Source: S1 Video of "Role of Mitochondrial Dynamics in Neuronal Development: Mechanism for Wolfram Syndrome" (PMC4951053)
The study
The authors lower or remove WFS1, a protein of the endoplasmic reticulum membrane, in cultured rodent neurons, and examine mitochondria, calcium and neuronal growth.

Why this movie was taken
It illustrates the imaging assay used to follow individual mitochondria. Primary neurons (probably rat cortical; the caption does not state cell type or treatment) express mitochondrially targeted Kikume Green-Red (mito-KikGR1). The protein is green until selected mitochondria are irradiated with a 405-nm laser, which converts it to red. Green therefore marks non-activated mitochondria and red marks photoactivated ones; yellow means both forms are present at the same place. Live confocal imaging, 63x water objective, 37°C, single panel. The methods give one image every 10 s for 10 min for this assay; the timing of this particular file is not stated and no clock is printed. Scale bar 2 µm.

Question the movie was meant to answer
How do the position, shape and colour of individual mitochondria change over time, and what happens if differently coloured mitochondria meet?

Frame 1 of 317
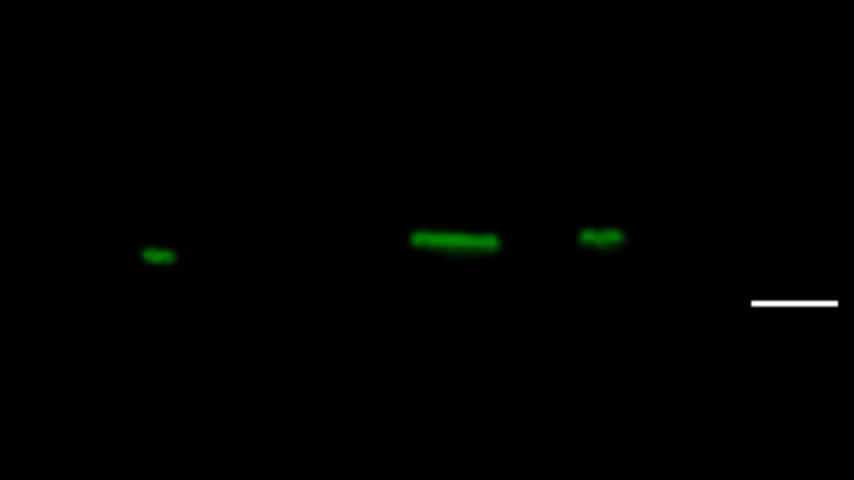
Three separate mitochondria lie roughly in a row, probably inside one thin axon or dendrite whose own outline is unlabelled. The middle one is a rod about 2 µm long, and its neighbours are about 1 µm or less. One neighbour sits just under 2 µm from the rod and the other more than 5 µm away. All three carry only non-activated mito-KikGR1, so no photoconversion is visible yet and their contents cannot be told apart.

In neurons generally, kinesin and dynein carry mitochondria along microtubules, while anchoring and local calcium, sensed by Miro, hold many of them still. When two meet, mitofusins can join the outer membranes and OPA1 the inner ones, letting matrix contents mix; Drp1 divides them again, often where the ER wraps around them. WFS1 sits in the ER membrane, and its loss could disturb this balance through ER calcium handling, which is why the authors follow single organelles.

Converting a chosen mitochondrion with the 405-nm laser will give its matrix protein a separate identity. If it then meets an unconverted partner, lasting spread of both forms through a shared body would indicate fusion, whereas brief overlap could be mere passing or contact. One still frame cannot show which of these three are moving or anchored.

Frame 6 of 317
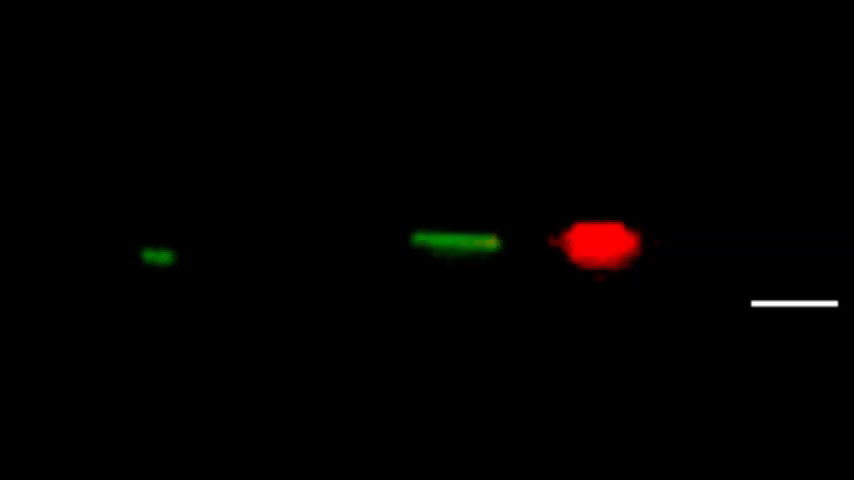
The laser has now given one mitochondrion, the short one closest to the rod, its own identity: its mito-KikGR1 gives an intense photoactivated signal, and its non-activated signal is no longer distinguishable. In Kikume-type proteins, violet light cleaves the protein backbone beside the chromophore and extends its conjugation. This is irreversible, and because the protein should be confined by the inner membrane, it marks this matrix until the protein is shared or degraded.

The organelle has probably not swollen. Its apparent doubling in thickness fits detector saturation and glare around a very bright source.

The rod and the far mitochondrion keep their positions and remain mostly non-activated. A trace of photoactivated signal appears at the rod end facing the target, but a dark gap still separates them, so stray 405-nm light or glare is likelier than fusion. That faint trace should be treated as the baseline when judging later mixing.

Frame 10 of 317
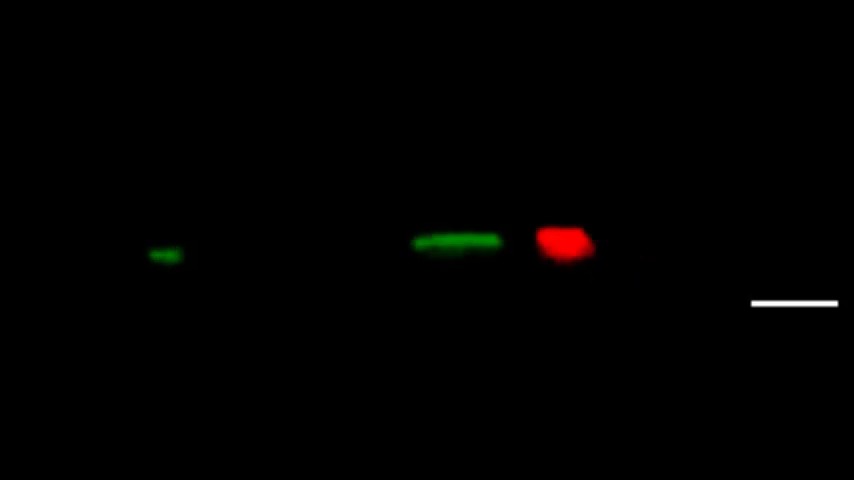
The photoactivated mitochondrion is now moving along the neurite toward the rod. Its centre has shifted by about 0.8 µm, narrowing the gap between them to roughly 0.8 µm. The rod stays in place, so this is movement of the organelle and not drift of the cell or stage. A microtubule motor is probably pulling it, but without knowing which way the cell body lies, kinesin and dynein cannot be told apart. The far mitochondrion shifts by only about 0.2 µm, which could be jiggling on a tether.

The moving mitochondrion also looks smaller and less glaring, which supports detector saturation over swelling just after the laser pulse.

The trace at the rod's near end is no longer distinguishable. Because conversion is irreversible, this fits glare better than stray conversion or fusion, so the earlier baseline can be corrected: the rod now starts with essentially no detectable photoactivated protein. The two matrices remain separate.

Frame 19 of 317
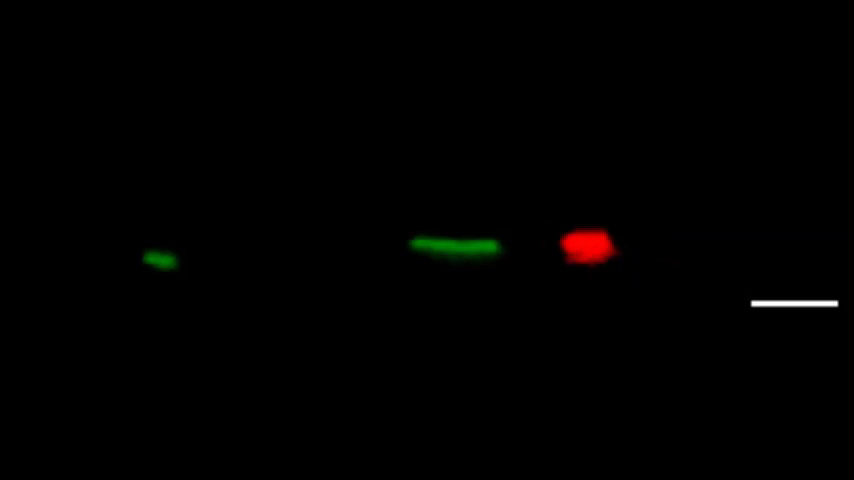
The photoactivated mitochondrion has reversed before reaching the rod. It crept about 0.1 µm closer, almost a pause, then backed away by roughly 0.6 µm in the later part of the interval, widening the gap to about 1.4 µm. The rod holds its place and only flexes slightly, while the far mitochondrion shifts about 0.1 µm, so the reversal belongs to this organelle and not to the whole neurite.

In neurons generally, mitochondria can carry kinesin and dynein together through Miro–TRAK adaptors, and a change in which motor dominates can reverse travel. That is a likely cause here, but recoil of a stretched tether would also return the organelle toward its starting point. The earlier approach therefore looks more like a short back-and-forth excursion than a sustained, directed run.

No contact occurred, and neither organelle shows the other's form of mito-KikGR1, so there is no sign of matrix exchange. Coming within about 0.7 µm did not lead to fusion.

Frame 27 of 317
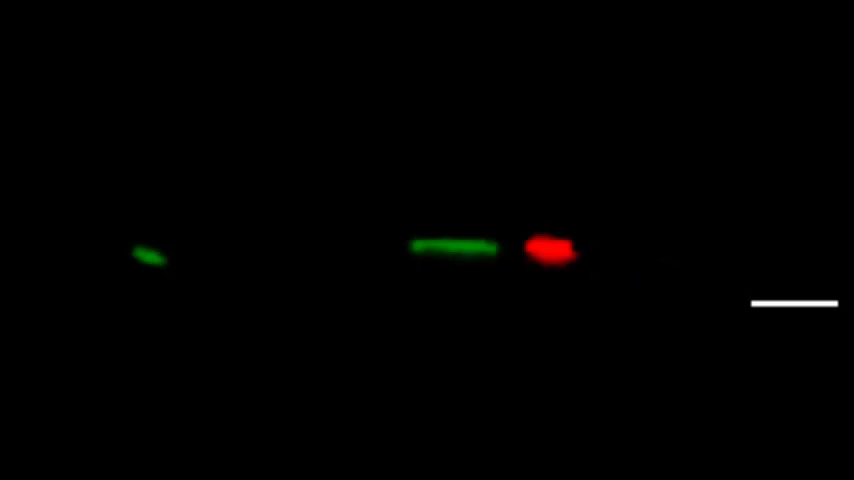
The photoactivated mitochondrion has turned back toward the rod, its second approach. It stayed almost still for the first half of the interval, then moved about 0.8 µm, closing the gap from roughly 1.3 to 0.6 µm, about as near as it has come so far. The rod shifts by less than 0.1 µm overall, so this is again movement of one organelle.

Elastic recoil could explain the retreat, but a fresh run after a pause needs a new force. Alternating kinesin and dynein activity on the same microtubule track is therefore the more likely cause of the whole sequence, although motor pull against a tether is still possible.

The far mitochondrion creeps about 0.25 µm away from the rod across both halves and tilts slightly, perhaps slow transport or slack in its anchoring.

A dark gap remains and neither partner shows the other's form of mito-KikGR1, so the matrices are still separate.

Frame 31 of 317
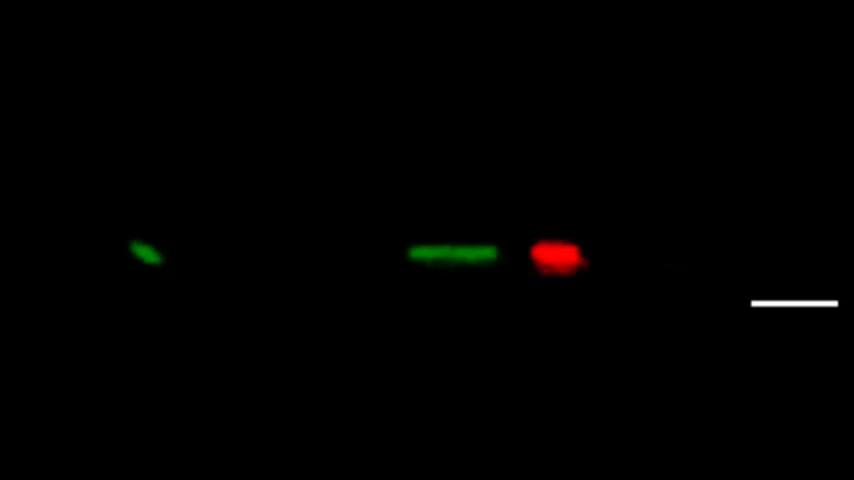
The second approach has stalled short of contact. The photoactivated mitochondrion has slipped back only about 0.15 µm, leaving a gap of roughly 0.75 µm, so it is essentially pausing rather than starting a clear new retreat. Its motors may be balanced or briefly disengaged, or a tether may be holding it; the movie cannot separate these. Both approaches have now ended at a similar distance from the rod, which might reflect a local obstacle or anchor in the neurite, but two visits are too few to show this.

The rod and its photoactivated neighbour also shift sideways together by about 0.15 µm, while the far mitochondrion tilts further and moves slightly the opposite way. This probably reflects local flexing of the neurite or its microtubules, since uniform stage drift would carry all three alike.

The gap stays dark and neither partner gains the other's form of mito-KikGR1, so there is still no evidence of matrix exchange.

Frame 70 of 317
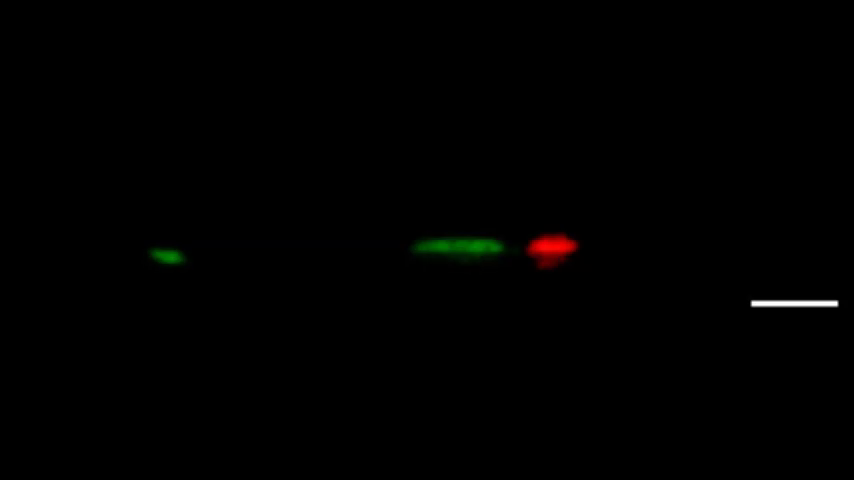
The photoactivated mitochondrion has settled into a long pause beside the rod. It jitters back and forth by about 0.2 µm, with no sustained run, which suggests anchoring or balanced motors. The gap still narrows, from nearly 0.8 to about 0.55 µm, partly because the rod itself shifts about 0.15 µm toward its neighbour late in the interval. That slightly weakens the idea of an obstacle at a fixed distance.

The rod also bows and straightens, probably as its surroundings or attached motors pull on it. The far mitochondrion moves about 0.5 µm toward the rod, reversing its earlier creep away, so that creep was not the start of sustained outward transport.

A very faint non-activated signal now appears in the gap. It could be a thin extension from the rod's tip, but it is near background and could be blur. No photoactivated protein is detectable in the rod, so there is still no evidence of fusion. The photoactivated signal looks weaker and smaller, more likely from bleaching or focus than from sharing.

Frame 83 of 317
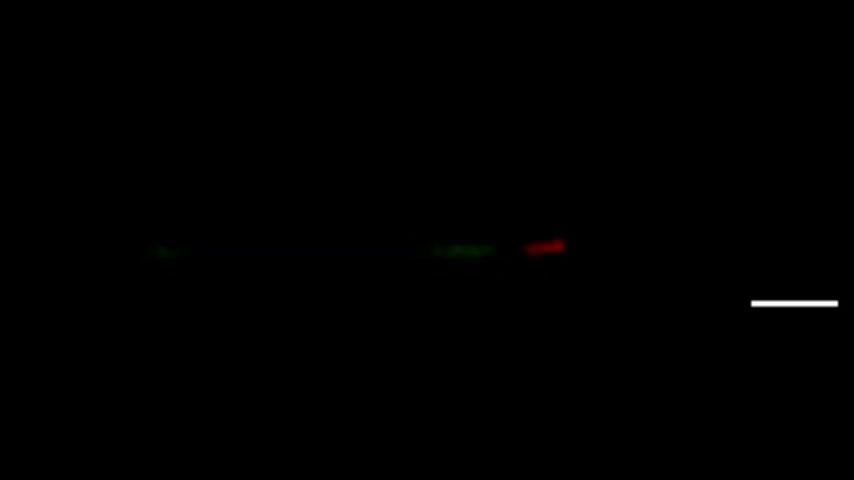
The three mitochondria hold their places, and the photoactivated one continues its pause beside the rod. Its centre moves no more than about 0.2 µm toward the rod, late in the interval, while the far mitochondrion stays put. The gap remains roughly 0.5-0.7 µm, so anchoring or balanced motors still fit.

All three organelles dim, most sharply at the end. Fusion would redistribute the two forms between partners, not weaken both forms even in a distant mitochondrion, so the neurite has probably moved out of focus. Their shorter, thinner outlines therefore do not show shrinkage or fission.

A faint lobe beside the photoactivated mitochondrion, about 0.5 µm to one side, thins to a thread and is lost as its source dims. The rod carries a weaker skirt on the same side, so this is more likely stray light from a bright organelle than a matrix-filled tubule. The weak non-activated signal in the gap persisted before fading too, slightly favouring a real extension from the rod. No mixing is detectable, though small transfers would now be missed.

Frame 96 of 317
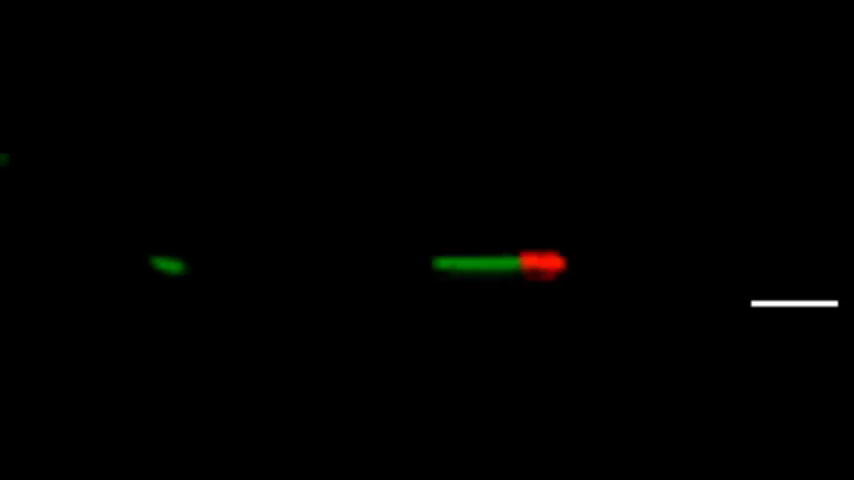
The photoactivated mitochondrion has now met the rod end to end, the first clear contact in the movie. Its long pause broke into back-and-forth runs: it came within roughly 0.25 µm, backed off about 0.65 µm, then returned about 0.4 µm. The rod also moved about 0.3 µm toward it at the end, so both closed the gap. Such reversals fit alternating kinesin and dynein, and argue against a fixed obstacle.

Contact is not yet fusion, because the rod shows no photoactivated protein. The photoactivated body does now carry a weak non-activated signal along most of its length, several times stronger than before. It was just as bright earlier without that signal, so bleed-through is unlikely. Passage in one direction only does not fit open matrix exchange, so a thin rod tip overlapping its partner is likelier, although a small early leak is possible. Mitofusins may be tethering the outer membranes, or the two may simply touch.

All three organelles brighten again, supporting focus loss as the cause of the earlier dimming. The faint lobe beside the photoactivated body keeps its place relative to it, as stray light would.

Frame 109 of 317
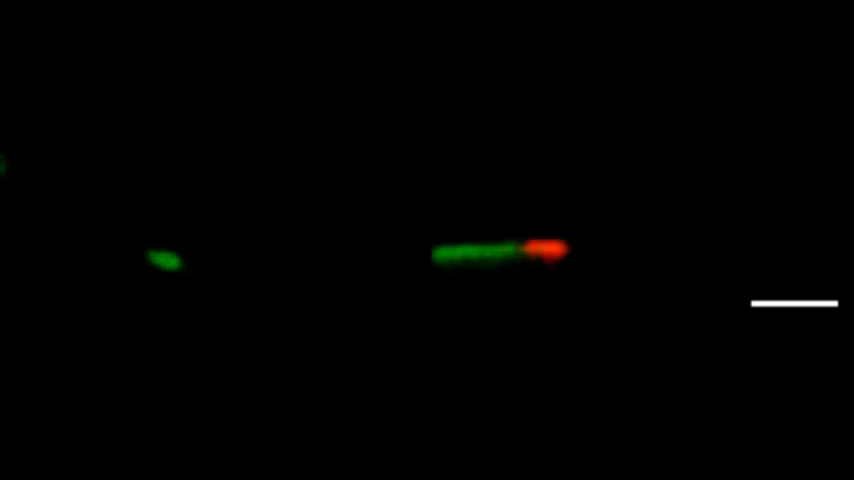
The two touching mitochondria now move as one unit, which suggests their outer membranes are tethered, perhaps by mitofusins. Rod and photoactivated partner shift together about 0.35 µm toward the far mitochondrion, then return a similar distance, with no dark gap opening. The far mitochondrion moves only about 0.1 µm, so drift cannot explain this. The rod sags midway and then straightens, as if pushed and pulled through the contact, although a shared microtubule track could also move both.

Matrix exchange becomes plausible only at the end. The weak non-activated signal over the photoactivated body eases slightly while the pair travels, then more than doubles along most of that body, as its photoactivated signal weakens slightly. The rod gains at most a trace of photoactivated protein at its tip, so overlap or blur still competes with a narrow, just-opened connection. In other cells, an open fusion mixes matrix proteins within seconds; persistence must decide.

A fourth, non-activated mitochondrion makes a brief excursion into view.

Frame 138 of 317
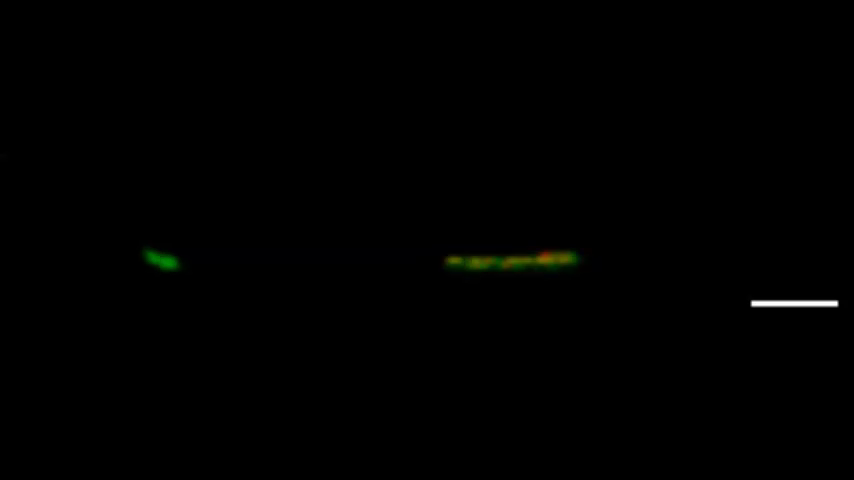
The two mitochondria have fused, and their matrices are now continuous. In the very next image after the last note, photoactivated mito-KikGR1 had reached the rod's far end and non-activated protein filled its partner. The partner's end was at first about 1.5 times richer in the photoactivated form; two images later the ends were even. Both forms have stayed together since, which passing or simple contact would not produce. In other cells, mitofusins join the outer membranes and OPA1 the inner ones; here inner-membrane fusion is inferred from the mixing.

The photoactivated signal drops sharply as it spreads, as expected when roughly 1 µm of labelled matrix is diluted into a body about 3 µm long. It then nearly halves again while the non-activated form barely changes. Dilution is over by then, so bleaching is the likelier cause. The far mitochondrion remains non-activated, so exchange is confined to the pair.

The fused body travels about 0.6 µm toward the far mitochondrion, returns, pauses, jumps about 0.75 µm the other way and slips halfway back, all without lengthening. A brief thinning near the old junction refills, so it is not fission.

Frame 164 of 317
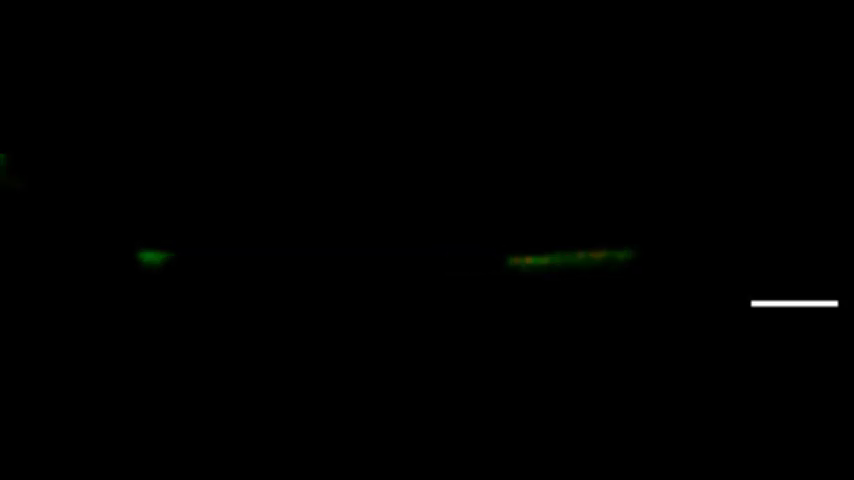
The fused mitochondrion makes its longest directed trip so far, about 1.3 µm away from the far mitochondrion, with the end contributed by the photoactivated partner leading. It starts slowly, travels steadily through the middle of the interval, then pauses. The far mitochondrion shifts only about 0.15 µm, so this is organelle transport, probably by kinesin or dynein along a microtubule. The body stays about 3 µm long and tilts, perhaps following a bend in its track, and both ends advance together with no gap opening. The pair is therefore carried as a single organelle, strengthening the case for complete, lasting fusion over transient matrix exchange.

Patches of photoactivated mito-KikGR1 change position along the body, again arguing against fixed matrix compartments. Both forms dim, and the far mitochondrion dims too, which fits a focus change. The photoactivated form fades faster, its share relative to the non-activated form falling by about half, so bleaching probably adds to the focus change.

A non-activated mitochondrion, possibly the earlier visitor, lingers at the edge beyond the far one, making no contact.

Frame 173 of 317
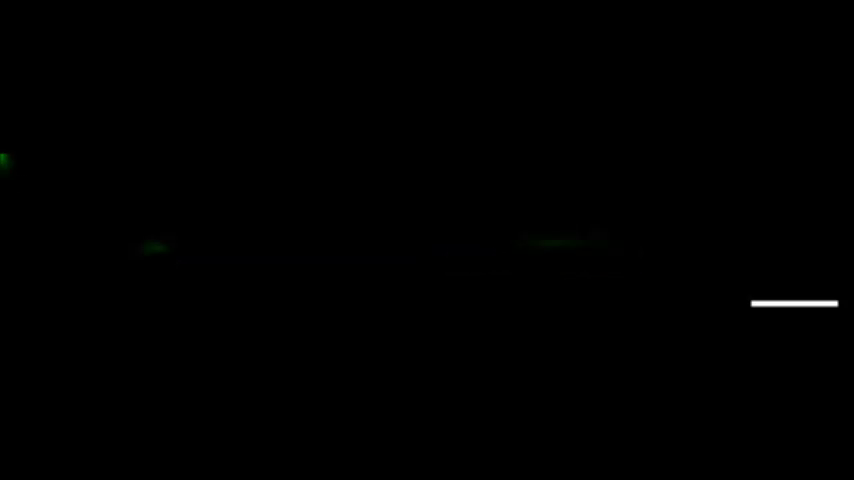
The neurite segment holding the fused mitochondrion and its far neighbour has probably shifted out of the focal plane. Both organelles almost vanish together, then begin to reappear faintly, having moved sideways in the same direction by about 0.35 and 0.2 µm. The mitochondrion at the edge does not fade and then brightens. It may lie at a different depth, perhaps in another neurite, though part of its brightening may be more of it entering view. Bleaching cannot explain a loss that is this sudden and already starting to reverse. A sudden loss of matrix protein or a pH change in two separate mitochondria at once is possible but less likely.

The fused body's earlier trip does not visibly continue. It remains a single faint streak near where it paused, and its shorter visible length need not mean contraction or fission, because dim ends disappear first. Photoactivated mito-KikGR1 is now below detection, so this frame cannot test whether the matrix stays mixed, but nothing suggests that the two partners have separated.

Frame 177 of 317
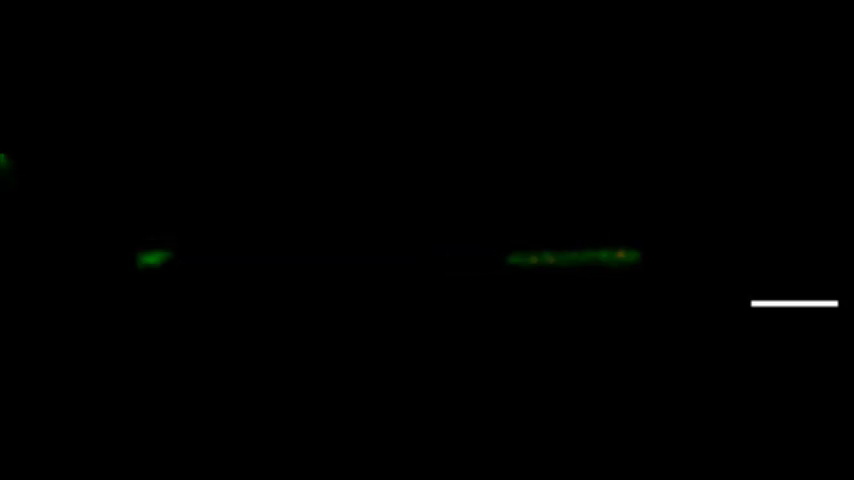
The fused mitochondrion comes through the fade intact, as one continuous body about 3 µm long with no gap where the two partners joined. Its earlier shortening was therefore loss of dim ends from view, not contraction or fission. It and the far mitochondrion brighten together and shift sideways by about 0.3 µm, returning from their previous displacement, while the edge mitochondrion dims somewhat. This supports a change in focal depth as the cause of the fade, probably from flexing of the neurite or refocusing.

Non-activated mito-KikGR1 is nearly as bright as before the fade, but the photoactivated form returns only as weak spots toward both ends, at less than half its earlier share. Focus would restore both forms, so the photoactivated form has probably bleached further. Its spots on both sides still fit one shared matrix, and being near the detection limit they probably reflect noise rather than compartments. The far mitochondrion shows no photoactivated protein and remains outside the exchange. Neither organelle makes a clear run along the neurite, so the pause continues.

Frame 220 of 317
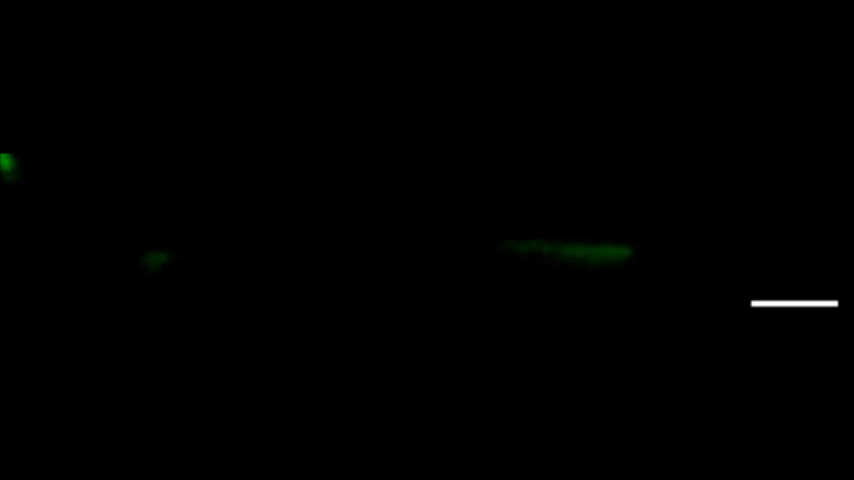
The fused mitochondrion remains one continuous body about 3 µm long and makes only a small excursion. It creeps about 0.3 µm toward the far mitochondrion, then returns a similar distance. The far mitochondrion makes a smaller shift in the same direction and back, so flexing of their neurite probably contributes alongside any motor pull.

The edge mitochondrion proves to be a rod. It advances at least 0.6 µm along its own slanted axis, partly withdraws, advances again and then mostly withdraws, probably by motor reversals in another neurite. Its dimming in the last note may therefore have been partly withdrawal from view, which weakens it as evidence for a depth change.

The fused body dims, then its partner-derived end and the adjoining stretch, together about 1.5-2 µm, brighten while the remaining rod-derived end stays thin and faint. This step in brightness lies inside the rod-derived part and not at the old junction, and no gap appears, so tilt through the focal plane is likelier than segregation or impending fission. Photoactivated mito-KikGR1 reappears briefly as spots near the middle and is now lost, so continued mixing cannot be tested.

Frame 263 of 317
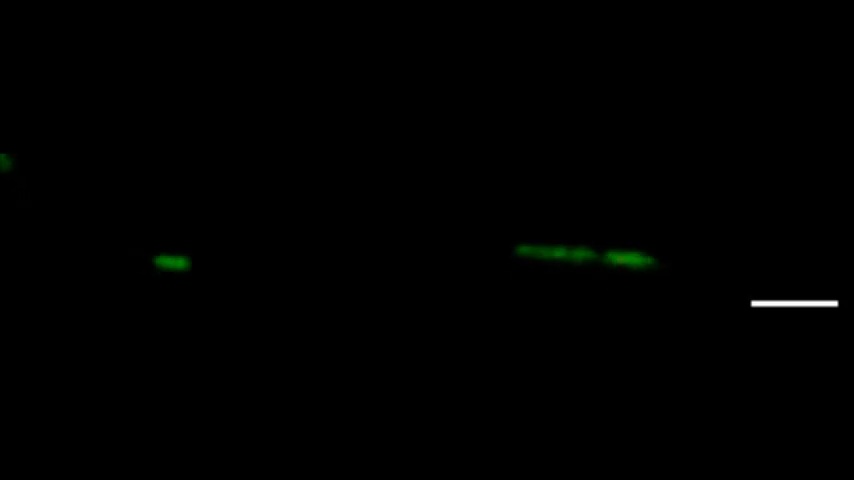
The fused mitochondrion is being pulled apart, and the first break comes early. Soon after the interval begins, its two ends move outward by about 0.4 and 0.3 µm and a dark gap of nearly 1 µm opens between them. One image later it is again a continuous body about 3 µm long. A partial gap opens once more and closes; then, after a spell of continuity, a narrowing deepens to an almost dark break. Parts of about 1.8 and 1.1 µm now lie on either side, near the old junction.

The outward movement of both ends makes a mere focus dip an incomplete explanation of the first gap, although focus may hide some of the link. Closure within one image fits recoil of a thin, stretched connection; scission followed by refusion is also possible. Opposing motors or a tether could supply the pull. In other cells, ER tubules and actin pre-constrict mitochondria and Drp1 completes division; neither is labelled here.

Weak photoactivated spots briefly appear on both sides, so each part would inherit mixed matrix. Lasting separation must confirm fission.

